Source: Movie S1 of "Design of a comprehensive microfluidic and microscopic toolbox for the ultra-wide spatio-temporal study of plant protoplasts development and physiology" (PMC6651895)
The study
The authors isolate protoplasts (cells with the wall digested away) from the moss Physcomitrella patens, hold them in U-shaped traps in a microfluidic chip under gentle medium flow, and image them as they develop.

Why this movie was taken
It tests whether early events in fragile, freshly isolated protoplasts can be followed on the chip by confocal microscopy. The line carries H2B-mRFP (purple, histone, marks nuclei/chromatin) and GFP-tubulin (green, microtubules). The green channel is a maximum projection. The matching figure shows a trap containing four protoplasts, so parts of neighbours may be visible. Single panel, no printed clock. The paper gives 20 min between time points for the matching figure; that each of the 11 movie frames is one such step is likely but not stated. The scale bar is unlabelled in the movie; it is 20 µm in the matching figure.

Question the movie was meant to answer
What happens to the nucleus and the microtubules of a trapped protoplast over the recording, and when?

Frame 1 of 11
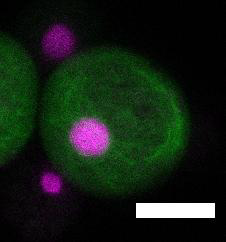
The trapped cell is a moss protoplast in interphase, still round but no longer entirely bare: in the companion calcofluor movie of what is evidently the same cell, this moment falls 6 h into recording and patches of new wall already dot its surface. Taking the bar as 20 µm, it is about 37 µm across, with a nucleus of about 10 µm. H2B-mRFP fills that nucleus as an evenly packed, smooth-edged disc, so the chromatin is decondensed, with no chromosomes and no spindle. The nucleus lies off-centre, toward the neighbouring protoplast.

GFP-tubulin reports both free dimers and polymer. Here it is mostly a diffuse haze, with a brighter cortical band on the side away from the neighbour, perhaps microtubules or simply thicker cytoplasm; the projection resolves few filaments. The dimmer interior is probably vacuole and chloroplasts. Two more nuclei lie just outside this cell with almost no tubulin around them; they probably belong to trap-mates, and the small, compact one may be in a damaged cell.

In other work, most Physcomitrella protoplasts rebuild a wall within a day and divide by three days, then regenerate filaments (PMC3335808). Plant cells lack centrosomes, so their microtubules must reorganise around the nucleus into a spindle, then a phragmoplast that builds the new wall. The recording tests whether this cell can do so under flow and laser exposure.

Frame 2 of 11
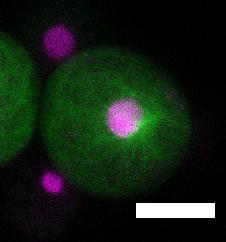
The protoplast appears to be reorganising around its nucleus, probably in preparation for division. The nucleus has moved about 10 µm, from the side facing the neighbour to near the cell's centre, while the trap-mates' nuclei stayed put, so the whole trap did not shift. Over the 20 min step this averages roughly 0.5 µm/min, plausible for cytoskeleton-driven transport. A roll of the whole cell is unlikely, because the wall patches on its surface hold their places over the same interval in the companion calcofluor movie.

GFP-tubulin now concentrates against the nuclear face away from the neighbour, with a fainter halo around the rest, and the cortical band has gone. This suggests microtubules growing from the nuclear region while cortical tubulin is lost or redistributed. In moss gametophore cells, a transient cytoplasmic microtubule-organising centre forms at prophase, and in moss filament cells the spindle factor TPX2 marks a microtubule cap on one side of the prophase nucleus (PMC9072379); this one-sided focus may be similar to either, but pooled cytoplasm could look alike.

H2B-mRFP is less even and the nucleus slightly flattened beside the focus, but no chromosomes are resolved, so mitosis is not yet established.

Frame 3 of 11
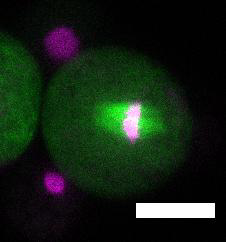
The protoplast has entered mitosis: its chromosomes have condensed and gathered into a plate across a bipolar spindle, which puts it in metaphase or late prometaphase. H2B-mRFP has gone from a round nucleus to a dense, ragged bar about 10 µm long and 3–4 µm thick. Tubulin lies directly against both faces, so the nuclear envelope has presumably broken down. Entry and spindle assembly fit within one interval, probably 20 min. This supports reading the earlier perinuclear focus as preparation for division.

GFP-tubulin forms a spindle roughly 17 µm long while the surrounding cytoplasm dims and the neighbour's does not, as expected if free dimers are drawn into polymer. The half toward the neighbour is broader and brighter, opposite the earlier focus, so that focus did not simply persist as the dominant half; spindle tilt could add to the asymmetry. The uneven plate may be tilted or still aligning. No sister chromatids have separated.

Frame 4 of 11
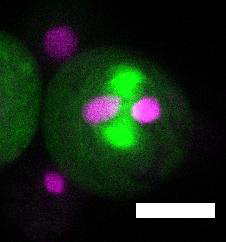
The protoplast has completed chromosome segregation and is now in cytokinesis, with a phragmoplast laying out the new division plane. The single plate has become two smooth H2B-mRFP bodies about 11 µm apart along the former spindle axis, so anaphase passed unseen within one interval, probably 20 min. Their rounded outlines suggest telophase nuclei re-forming. The one nearer the neighbour is larger and dimmer, perhaps because it is decondensing sooner or is tilted.

GFP-tubulin has left the spindle poles for the plane between the daughters, spanning about 21 µm, with two intense lobes beyond the nuclei and a weak bridge between them. This fits an expanding phragmoplast seen edge-on: microtubules disassemble in the centre and repolymerise at the outward-moving rim, where they guide vesicles to the growing cell plate. The plate itself is unlabelled. A complete ring should brighten the projected middle, so the stack may miss part of it. One lobe lies about 4 µm from the cortex, the other about 12 µm, so expansion is probably unfinished and may reach one side first.

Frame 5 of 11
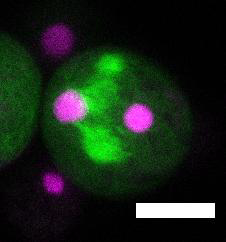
The protoplast is continuing cytokinesis: its phragmoplast is expanding toward the cortex while the daughter nuclei move apart. The brightest tubulin has moved outward, stretching the array from about 21 to 27 µm. One rim is now within 1–2 µm of the cell edge, the other still about 7 µm short, which strengthens the earlier hint that expansion reaches one side first.

Both H2B-mRFP bodies are now smooth and round, 7–8 µm across and about 17 µm apart, as expected for re-formed nuclei. The nucleus nearer the neighbour has brightened, so its earlier dimness was probably tilt or focus rather than faster decondensation.

That nucleus moved about 8 µm toward the cortex. Its sister followed by roughly 3 µm in a similar direction, and the phragmoplast by about 5 µm, midway between them. The pair is therefore spreading while the whole division apparatus shifts toward the neighbour inside a stationary cell; wall patches on the surface hold still in the companion calcofluor movie, so this is internal transport rather than cell roll. That stain also gains a faint band between the daughters, probably the young cell plate. GFP-tubulin fans from the first nucleus toward the plane but barely touches its sister. This may be new nucleus-associated microtubules, or a phragmoplast seen obliquely.

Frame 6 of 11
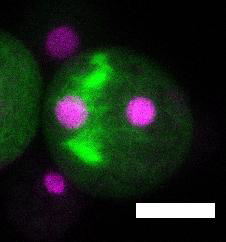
The protoplast is still in cytokinesis, but its phragmoplast is now reorganising more than widening. GFP-tubulin has thinned between the daughter nuclei and tightened into sharper, brighter bands on either side of the nucleus nearer the neighbour, as expected when microtubules disassemble behind the advancing cell plate and persist at the rim. The array's extent is nearly unchanged, about 27–28 µm. One rim still nearly touches the cortex and the other remains about 7 µm short, so outward growth has slowed or moved out of the projected plane.

The second band shifted about 5 µm toward the neighbour while the daughter nuclei stayed 17–18 µm apart and the cell's wall patches kept their places in the companion calcofluor movie, so this is not cell roll. The array is probably curving or tilting around the nearer nucleus, which would set up an unequal division with a smaller daughter beside the neighbour. Calcofluor supports a plate: new label now crosses mid-cell as a band between the two nuclei, on the far side of the tubulin. The weak tubulin still touching the nearer nucleus could be nucleus-associated microtubules or oblique phragmoplast; its sister remains almost bare. Both H2B-mRFP discs stay round and similar in size, so the nuclei look settled while wall building continues.

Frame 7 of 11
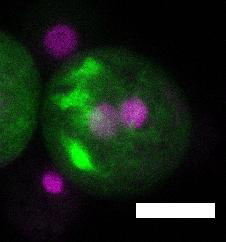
The protoplast is still dividing, and its daughter nuclei are now moving back toward each other. The nucleus nearer the neighbour moved about 8 µm inward while its sister moved only about 2 µm, so their projected separation dropped from 17–18 to about 7.5 µm. Trap-mates barely moved, and the dividing cell's own wall patches stayed fixed in the companion calcofluor movie, so neither a trap shift nor a roll of the cell explains it: the nuclei moved within the cell. H2B-mRFP is weaker in both daughters, especially the displaced one, so they probably also changed depth. Kinesin-14 motors help position nuclei in moss filament cells (PMC8298521), so microtubule transport is a candidate; nothing here reports the motor.

GFP-tubulin has broken into three main patches, probably parts of a phragmoplast rim seen obliquely as the centre clears. Its span remains about 28 µm, but the lagging rim's gap to the cortex has closed to roughly 5 µm. Both nuclei now project to the same side of the brightest bands, so the plate must be tilted or curved. New calcofluor label fits that: it runs from the tubulin patches near the cortex back through mid-cell across the nuclei, like a plate bowed away from the neighbour.

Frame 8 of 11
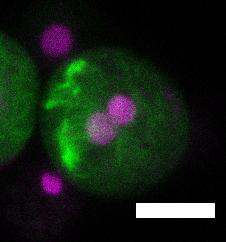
The protoplast is probably in late cytokinesis, with its phragmoplast thinning as the remaining microtubules reach the cortex. The GFP-tubulin patches have shifted about 3–4 µm toward the neighbour, and the broad ones have narrowed into slender strands plus one thicker band. Their span is still about 28 µm, but both ends now lie within about 2–3 µm of the cell edge, so the lagging side has nearly caught up. The tubulin beside the nearer nucleus has mostly gone, and the cytoplasm on the far side looks slightly brighter, perhaps from released dimers.

The daughter nuclei have come to about 7 µm apart, roughly one diameter, so their outlines now touch. The sister moved about 3 µm and the nearer nucleus about 2 µm, turning their axis by nearly 30°; trap-mates shifted 1 µm or less, and the cell's wall patches did not turn. The nuclei are therefore being drawn together within the cell, probably against opposite faces of the new plate. No tubulin band separates them, but calcofluor label keeps building across mid-cell where they meet and along the outward-moving tubulin, so a tilted, bowed plate is the better reading than a missing one. Whether it is complete cannot be judged from a projection.

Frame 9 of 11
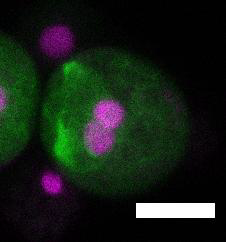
The protoplast is probably finishing cytokinesis, with its phragmoplast breaking down. The slender GFP-tubulin strands facing the neighbour have nearly vanished, the lobe beside the larger trap-mate nucleus has faded to a small cap near the cortex, and the remaining band is dimmer and more diffuse. Their overall span is still about 27 µm, so this interval brought microtubule loss rather than expansion. What remains is a haze on the neighbour's side that is markedly brighter than the far cytoplasm and ends along a curved edge running from the cap to the nuclei. This may be the boundary between two daughter compartments, though dispersing phragmoplast tubulin could look alike.

The daughter nuclei stay about 6 µm apart but moved 2–3 µm each, turning their axis by about 25°, now within about 20° of the line of remaining tubulin. A flat plate seen edge-on there could not separate them, so a bowed or strongly tilted one is needed; calcofluor label, still building at both tubulin remnants and across mid-cell, fits such a plate. The neighbour's nucleus has also come into view, so nuclear movement is not unique to the dividing cell.

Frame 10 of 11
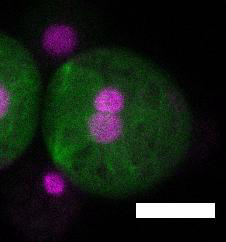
The protoplast has dismantled nearly all of its phragmoplast, so the microtubule phase of cytokinesis appears to be ending. The GFP-tubulin band has faded into a diffuse cortical patch, and the cap beside the larger trap-mate nucleus is now only a faint streak. The cytoplasm is more evenly labelled, as expected if polymer returns to free dimers; the neighbour did not dim similarly, which argues against bleaching alone. The side facing the neighbour nevertheless stays brighter than the far side, and the curved edge between them still runs through the nuclei, perhaps marking two daughter compartments. No clear interphase microtubule array is resolved yet.

The daughter nuclei travelled together about 3 µm toward the larger trap-mate nucleus, keeping their roughly 6 µm spacing while their axis turned about 15°. Trap-mates shifted less than 1 µm, the tubulin remnants did not follow, and the cell's wall patches did not turn, so this is movement of the pair inside the cell. H2B-mRFP still shows two touching, round nuclei on the same side of the remnants. With calcofluor label still accumulating across mid-cell over the pair, a bowed plate between them is more likely than a binucleate cell, but complete separation is not established.

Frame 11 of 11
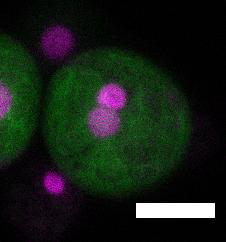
The protoplast has left the microtubule phase of cytokinesis and is returning to an interphase-like state. The last GFP-tubulin patch and streak have spread into broad, diffuse cytoplasmic signal, mainly toward the neighbour and on the side of the compact nucleus, with hardly any filaments resolved. Label along the far cortex is beginning to recover, though it remains weaker than before division. Released dimers or a fine, unresolved cortical array could give this.

The daughter nuclei have nearly settled: each moved only about 1 µm, and they remain about 6 µm apart while their axis turned back about 10°. H2B-mRFP stays round and evenly packed, brighter in the daughter toward the larger trap-mate, probably because the two lie at different depths.

Chromosome segregation was fast, complete within two 20 min intervals of the perinuclear focus; phragmoplast expansion and disassembly took about two hours more. Whether that is slow for a large, round cell or reflects imaging stress cannot be told from one division. This movie establishes nuclear division. Calcofluor label that built up across mid-cell in step with the phragmoplast makes a new cross-wall likely, but no section through depth shows it closing between the nuclei.

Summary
A plant cell without centrosomes divides by rebuilding one microtubule pool, first into a spindle that separates chromosomes, then into a phragmoplast that guides new wall material. This protoplast did so on the chip while staying round and about 37 µm across. Times use 20 min per frame: this movie's drift matches that of the calcofluor movie of the same trap (Movie S2) point for point from 360 to 560 min on its clock. At 0 min the cell was in interphase, with an off-centre nucleus and a partly rebuilt wall. By 20 min the nucleus was central, with tubulin concentrated on one side. At 40 min condensed chromosomes lay across a spindle while cytoplasmic tubulin dimmed slightly. By 60 min segregation was complete and a phragmoplast lay between the daughters. It widened from about 21 to 27 µm by 80 min, then curved or tilted as its centre cleared, and fragmented from 120 min. From 160 to 200 min the remnants dispersed and diffuse tubulin recovered. The daughter nuclei, 17–18 µm apart at 80–100 min, ended touching in projection, about 6 µm apart. The cell's wall patches did not turn, so the nuclei moved inside it rather than being carried by cell roll.

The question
The nucleus centres (frame 2), its chromatin condenses onto a metaphase-like plate (frame 3), and two daughter nuclei form (frame 4), become round (frame 5) and later lie close together (frames 7–11). Microtubules go from mostly diffuse label (frame 1) to a perinuclear focus (2), spindle (3), phragmoplast (4–8), and dispersal (9–11). The movie answers the question clearly for this order, and shows that this cell can complete mitosis on the chip. It answers timing to within 20 min: anaphase and envelope breakdown fall between frames. It does not itself label a plate, but calcofluor in the same cell gains a band across mid-cell, between the daughters, from about frame 5, so a cross-wall probably formed. Its closure is unproven, and only one division is followed.

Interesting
1. The daughter nuclei separate, then come together in projection, both on the same side of the last phragmoplast remnants. A plate bowed away from the neighbour, with the nuclei drawn back against its two faces, fits the calcofluor band and the curved edge in the tubulin haze. The movement is certain in projection, its cause is not, and a binucleate cell is less likely but not excluded. Full-depth imaging with a membrane dye would separate these, and kinesin-14 mutants would test transport.

2. Tubulin gathers on one side of the nucleus before the spindle forms. It may be an acentrosomal organising centre like that of gametophore cells, which sets spindle orientation there, or the one-sided cap of filament cells (PMC9072379). My confidence is moderate, from one frame. Imaging every minute with γ-tubulin or EB1 markers, then disrupting the focus, would test this.

3. The phragmoplast widens quickly, then its span stalls near 28 µm, one rim reaching the cortex well before the other. Moss filament cells divide without a preprophase band, and myosin VIII helps guide their phragmoplast to the cortex (PMC4171706); a round cell with a patchy wall may complete its plate unevenly. My confidence is moderate, because tilt of the array could mimic this. Three-dimensional plate imaging, comparing wall-regenerated cells and lower laser doses, would help.

